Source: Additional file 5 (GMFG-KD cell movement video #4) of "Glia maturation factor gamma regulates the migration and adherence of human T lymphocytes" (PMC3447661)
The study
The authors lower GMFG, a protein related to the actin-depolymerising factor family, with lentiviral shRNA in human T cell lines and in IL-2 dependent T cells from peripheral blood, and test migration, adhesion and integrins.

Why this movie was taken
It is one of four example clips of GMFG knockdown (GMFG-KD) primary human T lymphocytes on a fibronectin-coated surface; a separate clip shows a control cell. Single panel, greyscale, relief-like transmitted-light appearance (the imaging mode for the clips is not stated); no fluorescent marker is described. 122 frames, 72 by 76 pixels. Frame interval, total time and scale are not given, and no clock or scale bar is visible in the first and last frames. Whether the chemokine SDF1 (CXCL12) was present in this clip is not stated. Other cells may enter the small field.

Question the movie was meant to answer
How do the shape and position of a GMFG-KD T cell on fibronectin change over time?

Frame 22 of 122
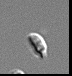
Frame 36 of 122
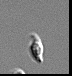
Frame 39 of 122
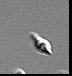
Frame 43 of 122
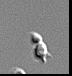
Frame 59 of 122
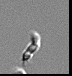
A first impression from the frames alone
The lasting hold may be a smooth, low, spread pad rather than a uropod tip, and it outlives changes of polarity. Frames: the end near the fixed site is repeatedly a smooth, low-relief cap. It appears as a curved tail in 35–59, as a rounded crescent nearly separated from the thick body at 66, and as a similar crescent at 122. The cap or knob lies at nearly the same place although the thick body points in very different directions around it. The same site serves as rear (22–59), as the place where a new end opens (66–75) and as rear again (77–107). Knowledge: a uropod is normally defined by polarity and travels with the cell. Inference: the site may be a surface-fixed adhesion domain that does not follow front–rear identity, so each new polarity must pivot around it. This goes beyond slow rear release, because the contact would not need to be a rear at all.

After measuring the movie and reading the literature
T cell's stuck rear stays put between turns
In one film, a T cell depleted of the protein GMFG stretches out in new directions while one end stays near the same spot in 62 of 72 elongated frames, which fits the paper's own account of a tail that cannot let go rather than a new kind of attachment pad.

What cannot be tested comes first. The proposal is that this GMFG-depleted T cell is held by a smooth, low pad that is not a rear, because it outlives changes of polarity. That needs a contact image and a uropod marker through several turns. The clip has neither, and in 29 of 101 frames the compact cell hides the site.

The fixed site is seen, in one cell. In 62 of 72 elongated frames one end lies within 3 px of a single point, in a cell 22 px wide; the best other point scores 13 of 72. Sixty-one pixels stay covered at least 95% of the time, and randomly rotated outlines leave none. Across the five clearest phases, with fronts from south through west to north-east, the held cap scatters by 0.95 px.

That last figure is flattered by selection. With all ten elongated episodes, scatter is 2.94 px. Re-anchoring anywhere under the cell is unlikely (p=0.001 or less for radii of 7-9 px), but re-anchoring within 5 px is not excluded (p=0.14). In frames 99-101 the rear is 6 px away, and at 120 and 122 no end sits at the site. The hold also began during the film: in frames 1-10 the rear was 15 px away.

'Smooth and low' describes moments. Relief at the site changes about two-fold within a few frames, and the crescent at 66 is a rounded knob by 68. 'Not a rear' is not shown: the cell reaches 19-31 px ahead of the site and 3.5-6.5 px behind it, and I saw no front emerge there. A tail that fails to let go explains this more simply. Control cells carry a similar knob with them.

Other clips agree only in part. All three other knockdown clips keep one pixel covered for at least 149 frames, against 28 in the tracked control cell. For the same rear through changing fronts, S3 agrees late but creeps early, S4 is weak, S2 is mostly round, and automatic tests in S3 and S4 did not show it.

The paper already reports cells unable to detach, with pseudopods collapsing and forming at new sites, 'from a fixed point', tail-biased beta1 integrin in 80% of fixed knockdown cells of a line, and altered uropod retraction. Held leukocyte rears are known when calpain or CD31 function is lost. What is left is a small measurement in one cell: the rear usually comes back to about the same place. Cause and mechanism are untested here.

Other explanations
1. A surface-fixed adhesion domain independent of front-rear identity (first reader). For: the site outlasts several fronts. Against: 3.5-6.5 px of cell behind it, no front seen to start there; a uropod in place throughout would look the same. Decisive test (IRM/TIRF plus uropod marker) cannot be run. About 10%.
2. Contact lost and remade near the same place during compact phases, by small-range re-anchoring or a sticky spot. For: compact gaps; 99-101 is 6 px off, and all ten episodes together are compatible with re-anchoring within 5 px (p=0.14); S3 and S4 hold less tightly. Against: re-anchoring anywhere under the cell (radius 7-9 px) predicts 4.7-6.0 px, observed 2.94 (p=0.001 or less); the five clearest phases scatter by only 0.95 px. About 13%.
3. Drift, splicing or segmentation artefact. Against: steady late neighbour, no duplicates, outlines follow the cell. The early neighbour is a poor reference. About 2%.
4. For the 'low pad' look only: relief shading and focus, or brief flattening. Contrast at the site changes about two-fold in 2-4 frames. Which of these it is cannot be told.

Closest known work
Nearest: PMC3447661 (opened, source). Same cells and clips; already reports extension and retraction from a fixed point, failure to detach, collapse and re-formation of pseudopodia, and tail-biased beta1 in a cell line. Left as new: only the measured recurrence of the rear at about one place over successive fronts in one cell.
PMC2994845 (opened): calpain-inhibited T cells on ICAM-1 elongate with the trailing edge attached. Differs: they move on and rupture the link.
PMC10431918 (opened): CD31-deficient neutrophil uropods cannot detach from matrix. Differs: cell type; no pivoting in the passages read.
PMC9630475 (opened): infected neutrophils with a uropod retraction defect. Differs: adhesion unchanged.
PMC8595366 (opened): in neutrophil-like cells a strong rear resists becoming a front. Differs: cells not anchored.
PMC2928276 (opened): T cells with multiple lamellipodia after TCR signalling. Differs: no stable uropod.
All were read as passages around search words. Eight searches found no closer case, in openly licensed papers only.

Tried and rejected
Principal-axis tips with automatic choice of still end: mis-tracked in frames 22-40 (SD up to 10 px), main rms 2.78 px; S3 no better than chance (p=0.84), S4 9.88 px. Five selected phases (0.95 px) are kept only beside the unselected count (62 of 72) and the all-episode result (2.94 px; p=0.14 at radius 5 px), because selection flattered the claim. Relief contrast as a sign of a flat pad: rejected, swings two-fold. Moving bottom neighbour as early drift reference: poor, that cell enlarges or shifts. Control tracking was lost after frame 128; its rear cap rule is approximate.

